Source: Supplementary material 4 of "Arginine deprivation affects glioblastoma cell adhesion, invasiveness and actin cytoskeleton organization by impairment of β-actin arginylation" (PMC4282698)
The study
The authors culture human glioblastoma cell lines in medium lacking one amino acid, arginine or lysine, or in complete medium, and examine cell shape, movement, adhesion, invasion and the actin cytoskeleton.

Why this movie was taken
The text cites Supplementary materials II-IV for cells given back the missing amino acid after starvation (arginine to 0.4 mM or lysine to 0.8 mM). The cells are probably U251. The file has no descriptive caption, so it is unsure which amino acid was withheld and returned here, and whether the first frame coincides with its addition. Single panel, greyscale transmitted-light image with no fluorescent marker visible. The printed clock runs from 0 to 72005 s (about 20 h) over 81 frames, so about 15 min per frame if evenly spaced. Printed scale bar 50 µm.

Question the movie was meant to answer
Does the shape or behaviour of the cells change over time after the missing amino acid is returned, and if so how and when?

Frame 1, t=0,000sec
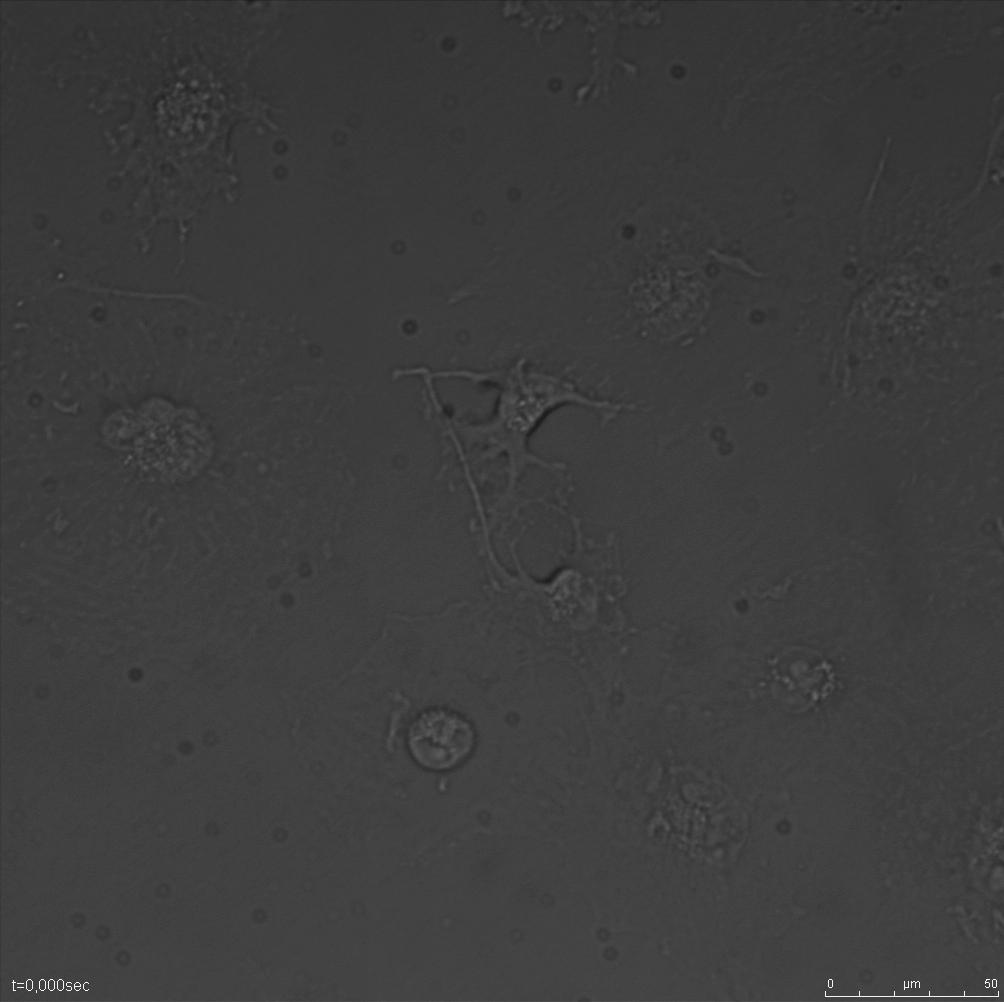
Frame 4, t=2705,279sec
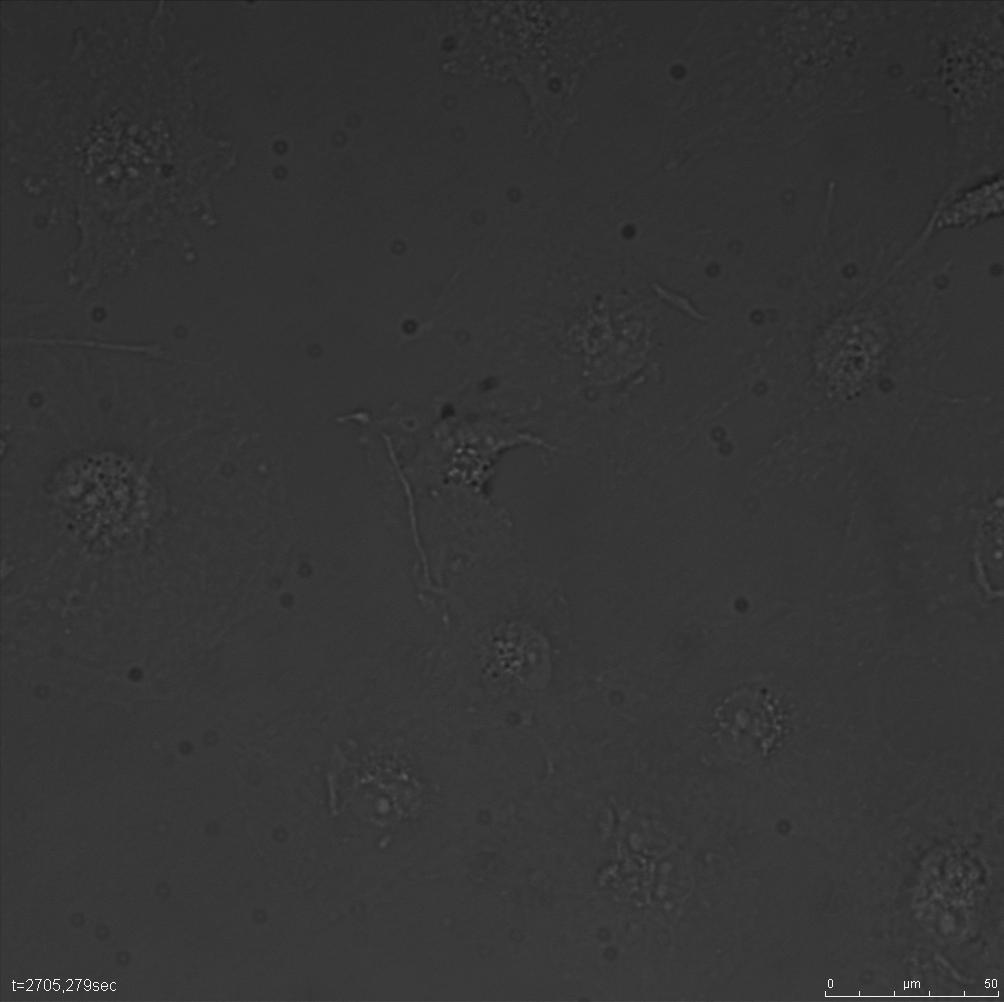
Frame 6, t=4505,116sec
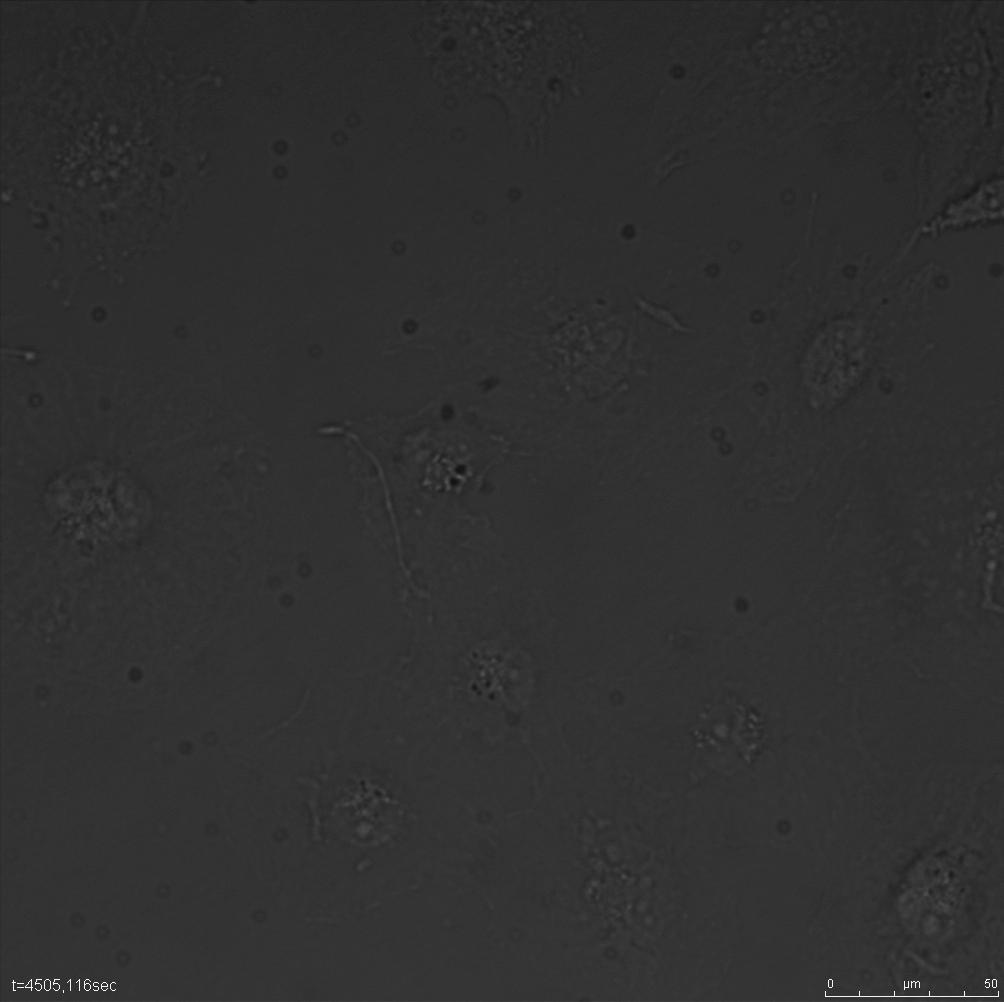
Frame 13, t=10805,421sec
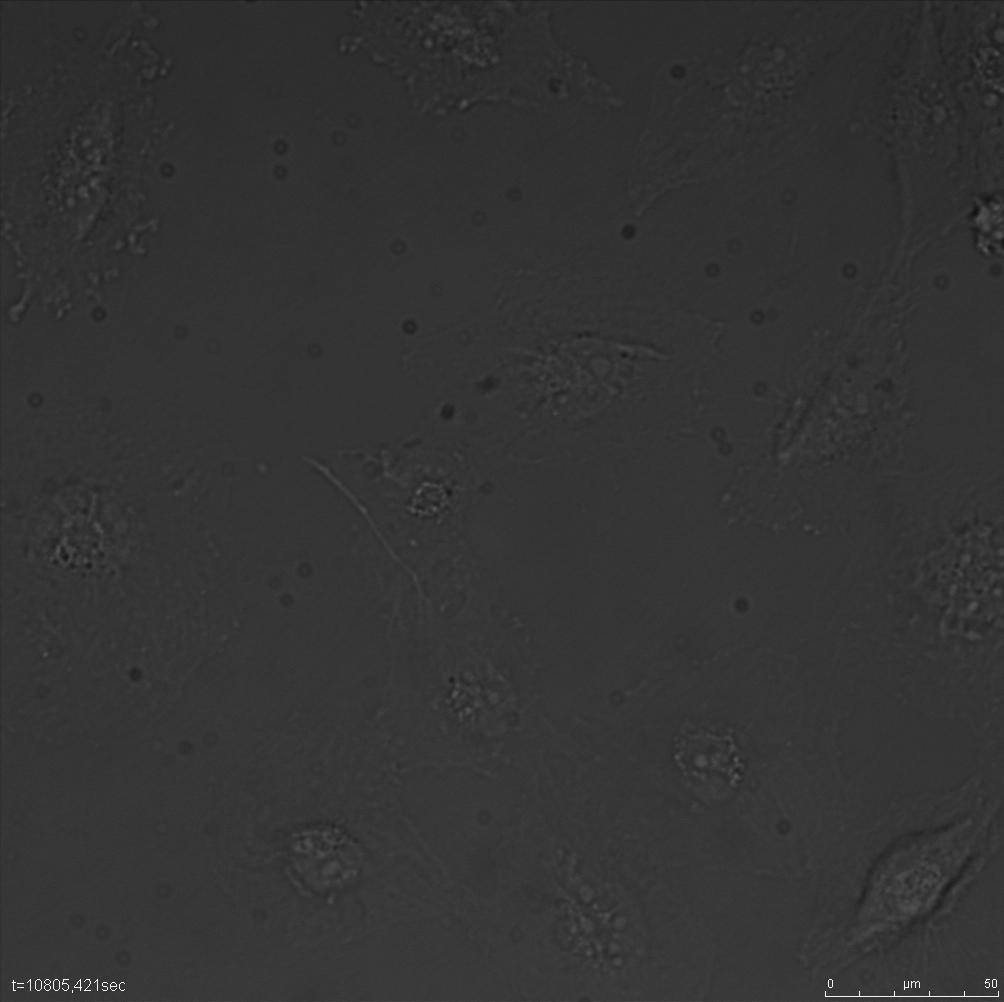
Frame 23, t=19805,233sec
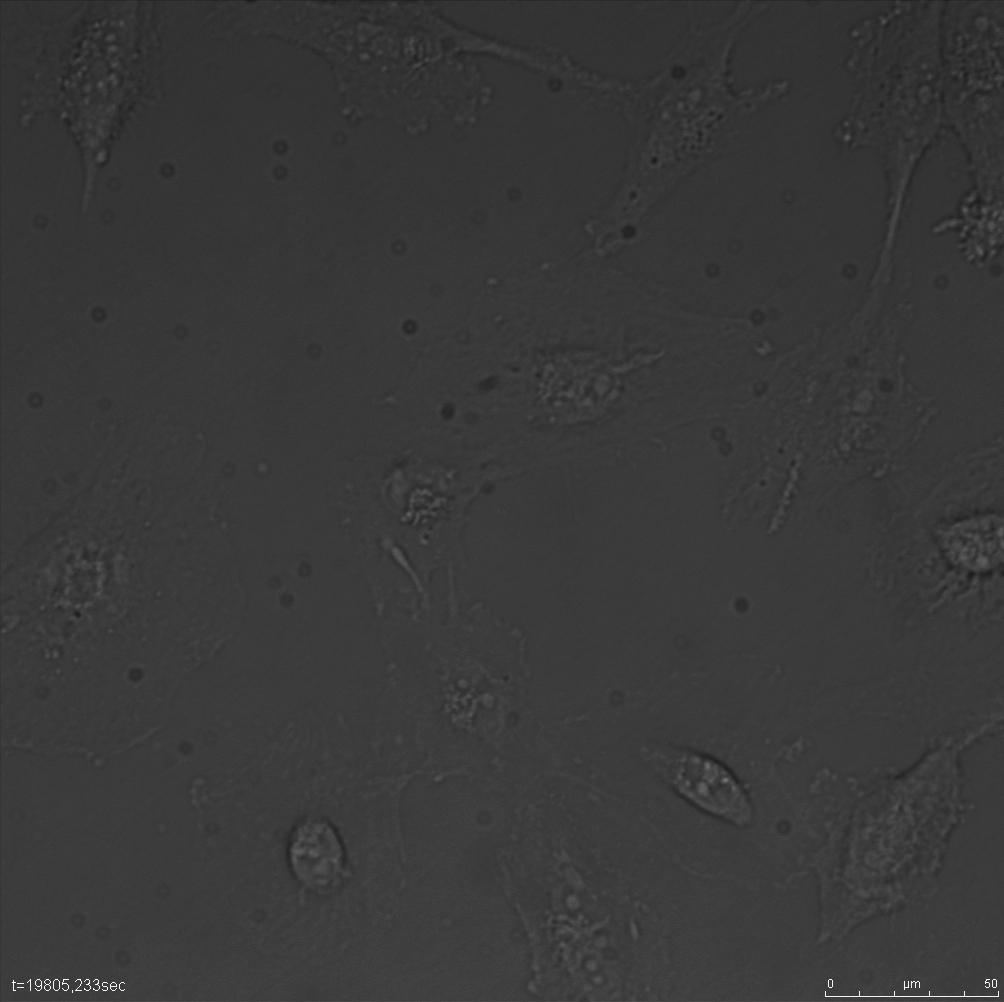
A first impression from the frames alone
The apparent recovery may be a net loss of spread area: very thin, possibly near-confluent lamellae give way to compact cells with defined edges. Early cells show granular centres, but their margins are almost invisible. By frames 64-81 the cells are compact, with sharp outlines and smooth empty substrate between them. In the close-ups of frames 10 and 17, faint curved lines bound a smooth patch well away from any obvious cell body, next to the lower-right cell. These lines look like edges of very thin lamellae around an opening gap. If so, the field was not sparse at the start but covered by overlapping, very thin cells that withdrew over hours, much as a film dewets. A gain in motility would then come with retraction of overspread lamellae rather than with spreading, which is the reverse of the simple recovery story. The curved lines and the change in texture are seen. The near-confluent start is inference, and focus drift could hide thin edges early on.

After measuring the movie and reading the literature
Thin-spread tumour cells shrink over twenty hours
In one 20-hour movie, thought to show glioblastoma cells given back a missing amino acid, 8 of 8 followed cells pulled in very thin, almost invisible skirts and together lost roughly 40% of the area they covered; what made them do so is untested.

What is missing comes first. The movie's treatment, the moment of amino-acid return and any matched control are unknown, and no membrane label exists. The finding below is about cell shape in one movie, not its cause.

The early frames look like a sparse field of granular centres. Enhancement shows each centre sitting in a wide, very thin skirt with radial fibres and a faint edge. Skirt texture is over twice that of bare substrate, while a thick cell in the same frame is crisp, so the faintness reflects thin cytoplasm rather than focus alone.

These skirts are withdrawn. All 8 of 8 cells followed from frame 17 to 66 became smaller at two thresholds, and 7 of 8 at a stricter one, by 22-58% each. The joint area of six of them fell by 41-44%, mostly between about 7 and 14 h. Late surroundings are as plain as distant substrate, so area is not merely hidden. Whole-field coverage falls further, from 0.62 to 0.18, partly because cells leave.

Several results cut the other way. A threshold too high for thin skirts makes the same cells appear to grow before they shrink. The lone lower-left cell loses 22% by automatic outline and 58% by hand, so the size of the effect is uncertain.

Two parts of the first reader's account fail. About 40% of the field was bare at the start, so it was not near-confluent. And the smooth patch in the lower right does not open; it shrinks from frame 8 and is gone by frame 28. This is cell-by-cell retraction, not a sheet dewetting.

Movement was higher in frames 40-53 than 12-25 in 8 of 8 tracked cells, but tracking is coarse, the rise starts before most area loss, and two cells slow again. A causal link is not shown.

The two other movies keep their coverage, but their conditions are unnamed and their cells were not measured singly, so a general effect of imaging remains possible.

The source paper reports fast restoration of the control phenotype within 3 h and shows stained cells before and 48 h after, without measuring area. Final cells here lack the wide crescent lamellipodia it shows for controls. Supplement 2 is a document, so movie numbering is uncertain. Searches found no direct precedent for the area course. Compaction with retraction fibres is familiar biology; what is new is the measured loss, in these eight cells. A membrane label in starved, refed and fed cells would test its cause.

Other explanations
1. Focus or contrast change alone (0.06). For: high thresholds give an initial rise. Against: crisp thick cells in the same early frames, plain late surroundings, and the amplitude-independent test.
2. Cells leaving the field as the sole cause (0.05). Contributes to whole-field coverage; cannot explain 8 of 8 followed cells shrinking.
3. Light, evaporation, pH or time in the chamber (0.3). Not excluded: the other two movies keep their coverage, but per-cell area was not measured there and supplement 3 cells also look more elongated at its end.
4. The movie is not a re-supplementation, for example starvation continuing (0.2). Supplement 2 is a DOC, so 'II-IV' cannot be three AVIs; late cells lack the wide crescent lamellipodia of control and -Lys cells.
5. Clustering and overlap (0.1 as main cause). Contributes in the five-cell chain; lone A and largely separate H and J also shrink (22-58%, 49% and 33%).

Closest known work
Nearest, opened: PMC4282698, the source. Same: reversible shape change of U251 after re-supplementation. New: per-cell area time course, showing loss of thin spread area. PMC7600648 (opened, passages): same cell line, restates 3 h recovery after arginine; no area time course in those passages. PMC5341870 (opened, no matching passage): methionine deprivation reduces migration by its abstract. PMC10715917 (search abstract only): theory linking large spreading to slower migration, no starvation. Searches for starvation/refeeding with spread area or lamella dewetting gave no direct precedent. Flat cells compacting and leaving retraction fibres on polarising is established knowledge.

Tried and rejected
Thresholds of 0.0055-0.007 follow compression noise; 0.015-0.03 miss thin skirts and first rise. Gap segmentation leaks at several frames. The far-left cell's outline (7602 to 2400 um2) is not counted because it leaves the field. Nearest-nucleus borders are only approximate. Conditions could not be assigned. Dust is fixed in the optics, so stage motion cannot be subtracted from speeds.

